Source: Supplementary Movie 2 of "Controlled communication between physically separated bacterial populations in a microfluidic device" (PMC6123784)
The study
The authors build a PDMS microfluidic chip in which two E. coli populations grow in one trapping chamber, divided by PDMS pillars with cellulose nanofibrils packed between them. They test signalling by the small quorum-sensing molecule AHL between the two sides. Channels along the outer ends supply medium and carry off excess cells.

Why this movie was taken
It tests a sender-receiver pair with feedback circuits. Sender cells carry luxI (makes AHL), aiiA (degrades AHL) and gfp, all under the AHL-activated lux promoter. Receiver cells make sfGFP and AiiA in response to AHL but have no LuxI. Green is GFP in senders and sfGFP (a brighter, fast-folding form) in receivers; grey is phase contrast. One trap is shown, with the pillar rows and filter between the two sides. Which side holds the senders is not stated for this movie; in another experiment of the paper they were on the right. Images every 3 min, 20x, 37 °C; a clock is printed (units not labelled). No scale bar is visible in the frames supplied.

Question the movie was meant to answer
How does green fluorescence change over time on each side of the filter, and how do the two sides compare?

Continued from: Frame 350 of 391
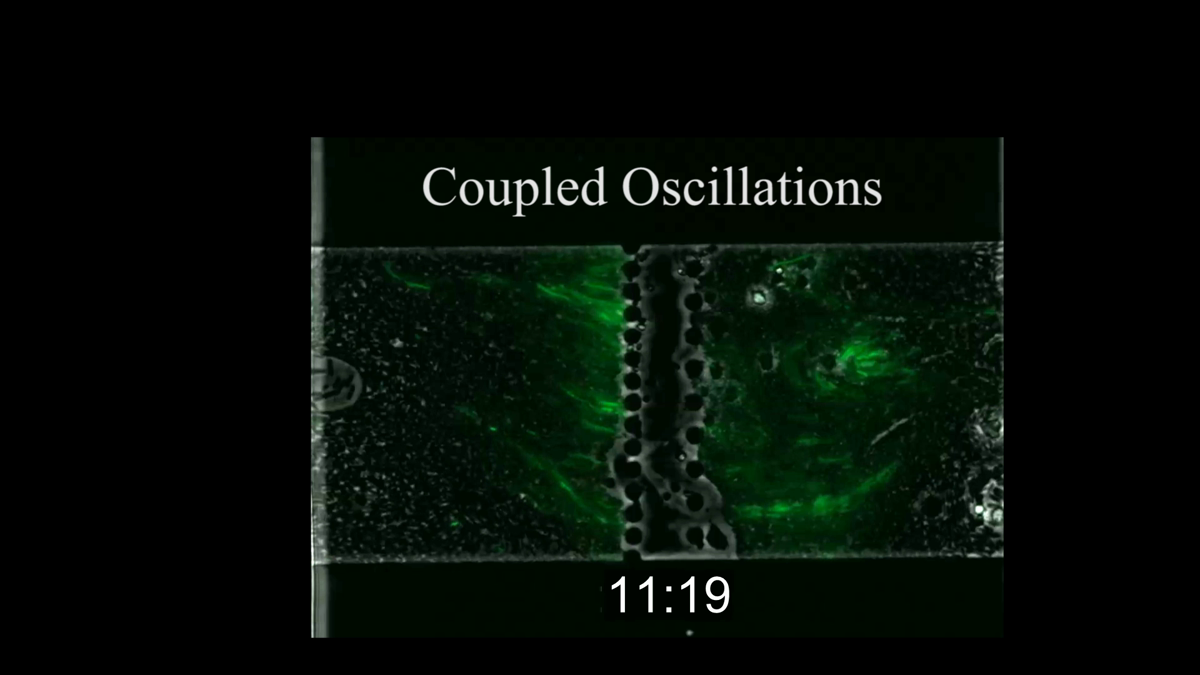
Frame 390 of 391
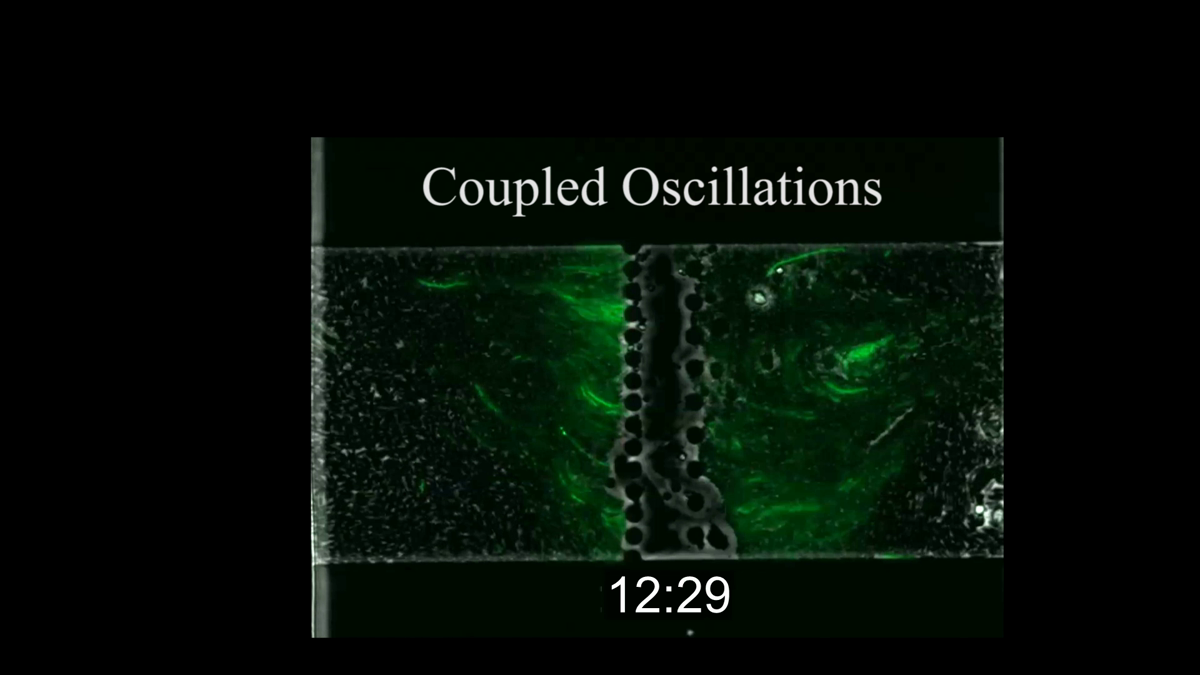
The senders fire once more and begin to rearm, so the lux oscillation lasts to the end of the movie. GFP spreads from the patch behind the obstacle and the side-wall stream to most senders by 11:26, peaks near 12:04, then collapses from 12:09 to 12:22. Those two places lead the filter half by about 4 to 5 min. Behind the obstacle GFP has dimmed by 12:22 and brightens again by 12:29, which supports renewed expression in a sheltered seed, where LuxI-made AHL probably recovers first. At 12:29 the senders are at or just short of their 11:19 phase, about 69 min later. Across the ten pulses of the movie the mean period is about 67 min.

The receivers follow in the same rhythm: sfGFP is strongest around 12:08, remains bright at 12:15 while senders fade, and is still dimming at 12:29 as they restart. They now reach half-rise about 5 min, peak about 8 min and half-fall about 10 min after the whole sender population, longer delays than in the first pulses, when the peaks coincided. Ignition has moved from the filter side into the interior, which could delay AHL reaching the barrier. Strong expression beside the filter weakens my guess that less AHL crosses. The receivers thus stay a filter-bound readout of sender AHL, if the side assignment holds.

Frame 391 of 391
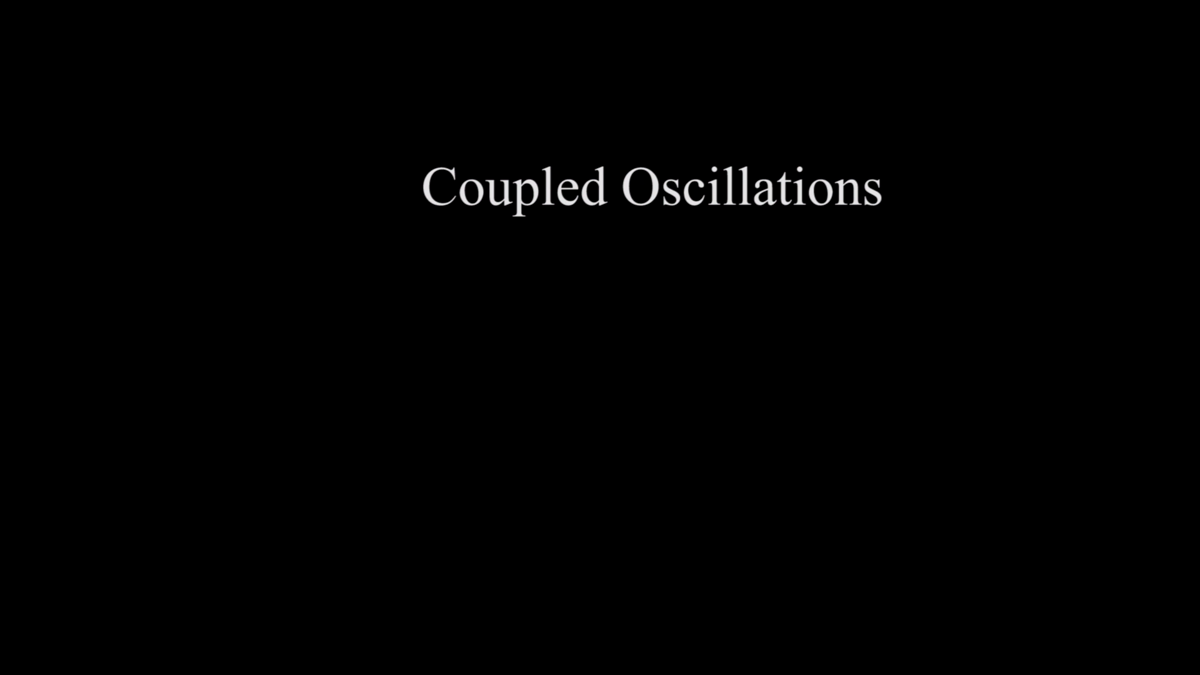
The cells are no longer shown in this frame, which carries only the title, so the sudden loss of signal is the end of the recording and not a lux shutoff. The last biological state is the one at 12:29: senders rearming behind the obstacle, and receivers still dimming beside the filter.

Over roughly 11.3 h, counting only new images at 3 min each, the probable senders pulsed ten times, about every 67 min, without damping. The receivers responded to every pulse with an sfGFP swing near the filter that was proportionally shallower, varied in height from pulse to pulse, and went from nearly in step to several minutes late. This fits AHL crossing the nanofibrils and driving cells that lack LuxI.

The movie alone does not show whether coupling runs both ways. Receiver AiiA could drain AHL from the senders, but their early dimming by the filter needs no such drain, because those cells also ignited early and stayed on about as long as cells farther in. Testing it would need senders without receivers. AHL and AiiA were never imaged, so their roles remain inferred from the circuit design.

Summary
Senders and receivers share a chamber split by a barrier that holds back cells but probably passes AHL. In senders, AHL turns on the lux promoter; LuxI makes more AHL, then AiiA destroys it, so the population should switch on together and shut itself off. The probable senders (right side) already carried GFP at 00:00, probably left from an earlier activation. They then lit from the filter half toward the outer channel, peaked near 00:20 and were almost dark by 01:08. The clock counts video seconds and frames, and many frames repeat the previous image: there are 227 distinct images, so at 3 min each the movie spans about 11.3 h. The senders pulse ten times, with peaks from 00:20 to 12:04 and a mean period of about 67 min (intervals about 64 to 72 min), without damping. The receivers, which cannot make AHL, respond to all ten pulses, mainly beside the filter, with a proportionally shallower swing and a height that varies although the senders' does not. AHL and AiiA were never imaged, so the mechanism is inferred from circuit design.

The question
Both sides oscillate with a shared period. The probable senders swing from nearly dark to lit across most of their area; receiver sfGFP stays banded near the filter, fades toward its channel and never fully disappears there. In the first five pulses the two sides rise and peak together to within about 3 min, with receivers about 3 to 4 min behind the senders nearest the filter; only the receivers' fall trails, by about 2 to 5 min. From the sixth pulse (peak 06:28) receivers rise about 2 to 6 min, peak 5 to 8 min and fall 8 to 10 min after the senders. Receiver signal also clears about half as fast as sender GFP, so they outlast fading senders, as at 03:20, 06:07, 07:16 and 10:06. The movie answers clearly how each side changes and how they compare. It answers only partly whether sender AHL drives the receivers, because side identity is inferred, there is no sender-free control, and sfGFP brightness and persistence affect amplitude and the trailing edge.

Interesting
First, the place of ignition moves. In the first pulse senders behind an obstacle light about 8 min after the filter half; from the seventh they lead it by 2 to 4 min, and in the last two a side-wall stream leads as well (10:13, 11:19). I am confident of the pattern, less of the cause. Cells behind the obstacle move several times more slowly than in neighbouring lanes, so AHL may be retained there; the side-wall stream is not slow. Build obstacles at chosen positions, or vary flow, and see whether ignition moves.

Second, receiver peaks weaken from the third to the fifth pulse, then jump by about 60% at the sixth, while sender peaks stay level. Receivers are therefore much brighter at 10:06 than at 06:07, at the same time after the preceding sender peak. Barrier permeability, cell packing or flow may have changed; the difference is clear, its cause is not. Measure barrier permeability with a fluorescent small-molecule tracer, and receiver density, in each cycle.

Third, receiver AiiA may load the senders. After the stronger receiver response began, sender intervals lengthened from about 66 to 72 and 69 min before returning to about 65, and filter-side senders lost their lead. One coincidence is weak evidence, and early dimming beside the filter (00:29) can be explained simply by earlier ignition there. My confidence is low. Replace receivers with cells lacking AiiA, or with no cells, and compare ignition site, shutoff timing and period.

